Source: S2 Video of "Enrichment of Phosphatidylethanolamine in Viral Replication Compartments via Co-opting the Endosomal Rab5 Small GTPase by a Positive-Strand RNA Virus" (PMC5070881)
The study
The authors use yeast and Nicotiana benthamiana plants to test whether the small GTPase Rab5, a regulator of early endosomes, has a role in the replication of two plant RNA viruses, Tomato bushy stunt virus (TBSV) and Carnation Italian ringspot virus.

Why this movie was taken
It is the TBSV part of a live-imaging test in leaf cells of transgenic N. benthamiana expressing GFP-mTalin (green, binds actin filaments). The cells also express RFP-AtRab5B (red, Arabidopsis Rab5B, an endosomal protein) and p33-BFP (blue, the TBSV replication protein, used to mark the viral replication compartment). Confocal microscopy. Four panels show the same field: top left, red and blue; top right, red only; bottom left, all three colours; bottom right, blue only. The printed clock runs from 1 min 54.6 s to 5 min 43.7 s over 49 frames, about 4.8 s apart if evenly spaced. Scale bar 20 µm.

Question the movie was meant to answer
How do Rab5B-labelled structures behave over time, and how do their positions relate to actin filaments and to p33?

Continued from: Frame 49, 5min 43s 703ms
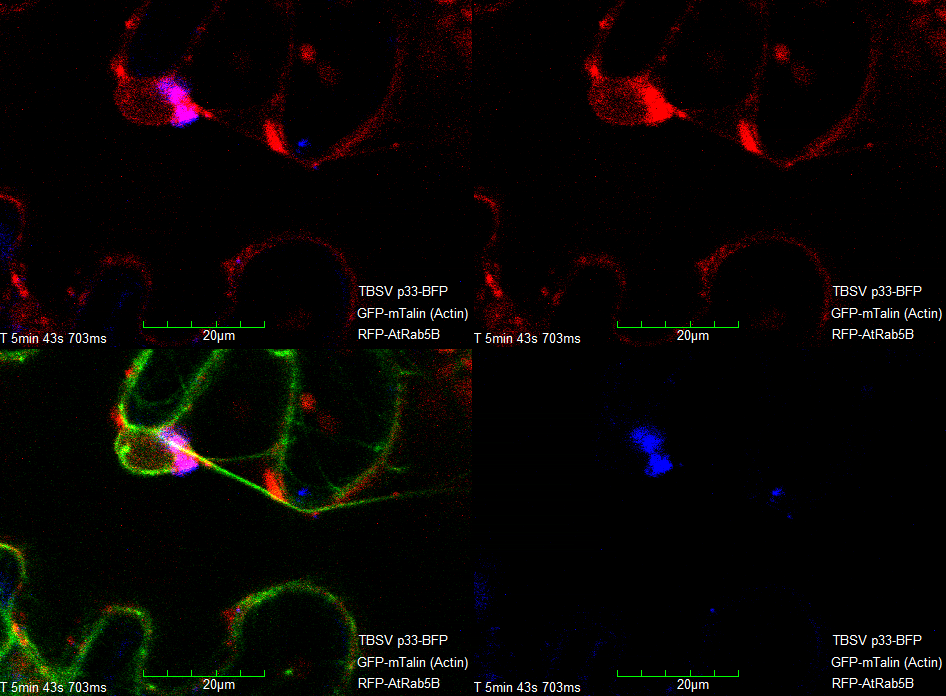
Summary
In these leaf epidermal cells, Rab5B marks two membrane populations sharing one actin scaffold. From the first frame (1 min 54 s) to the last (5 min 43 s), two Rab5B-rich p33 masses beside the probable nucleus stay anchored, with a thick actin cable running between them and on to a large Rab5B cluster. Smaller Rab5B bodies, probably endosomes, travel along actin-lined strands. From the start, a series of them runs in along fine strands to the cable's bend, mostly at 1–2 µm/s and always toward the bend; a larger one creeps from about 3 min 15 s, then accelerates and stops there by 3 min 54 s. A body carrying both Rab5B and p33 follows by 4 min 13 s and settles into the Rab5B patch by 4 min 51 s. Its p33 then splits. One part stays at the bend; the other moves with most of the Rab5B into the large cluster by 5 min 15 s and then down the cable to the lower p33 mass by about 5 min 25 s, where Rab5B and a faint p33 spot remain to the end. Myosin or streaming could drive this traffic; neither was tested.

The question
The movie answers much of this. Large Rab5B assemblies stay put while smaller ones run, pause, cluster and disperse, mostly along actin. Rab5B overlaps both large p33 masses throughout. One body carrying both proteins can be followed, in steps of 4.8 s, from the edge of the field to the bend, the cluster and the edge of the lower mass (3 min 54 s to 5 min 25 s). A Rab5B punctum without clear p33 probably reached the same mass shortly before. This supports delivery to the compartment along the cable, but the arriving p33 stays distinct and no entry or fusion is seen. The association is selective: a small p33 patch stays Rab5B-poor, and the large Rab5B cluster holds p33 only in passing. The compartment had formed before filming, so its first recruitment of Rab5B is not shown. Without perturbation, the movie cannot show that movement needs actin or that replication needs Rab5.

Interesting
1. The cable's bend halts many travelling bodies, then releases Rab5B membrane onward toward the nucleus side. Converging bundles may form a reversible sorting site. The repeated stopping is clear; the mechanism is less so. Fast volumetric imaging, with myosin inhibition or laser cutting of the strand, would test it.

2. p33 and Rab5B travel together, yet the p33 divides: part goes on with most of the Rab5B and part stays at the bend with little. On the lower wall too, a p33 spot outlasts the Rab5B concentration around it. The cargo could be an endosome bearing p33 or small replication compartments tethered to one. Co-transport is well supported; fission is a guess. Simultaneous-channel imaging with peroxisomal and viral RNA markers, plus correlative electron microscopy, would identify the membranes.

3. p33 sites differ in Rab5B: the masses beside the probable nucleus are rich, the small patch poor, even with Rab5B membrane a few micrometres away. This could reflect maturity, membrane origin or p33 amount. The difference is clear here, but its cause is unknown. Imaging from early expression, with double-stranded RNA labelling and photobleaching of Rab5B, could distinguish these.

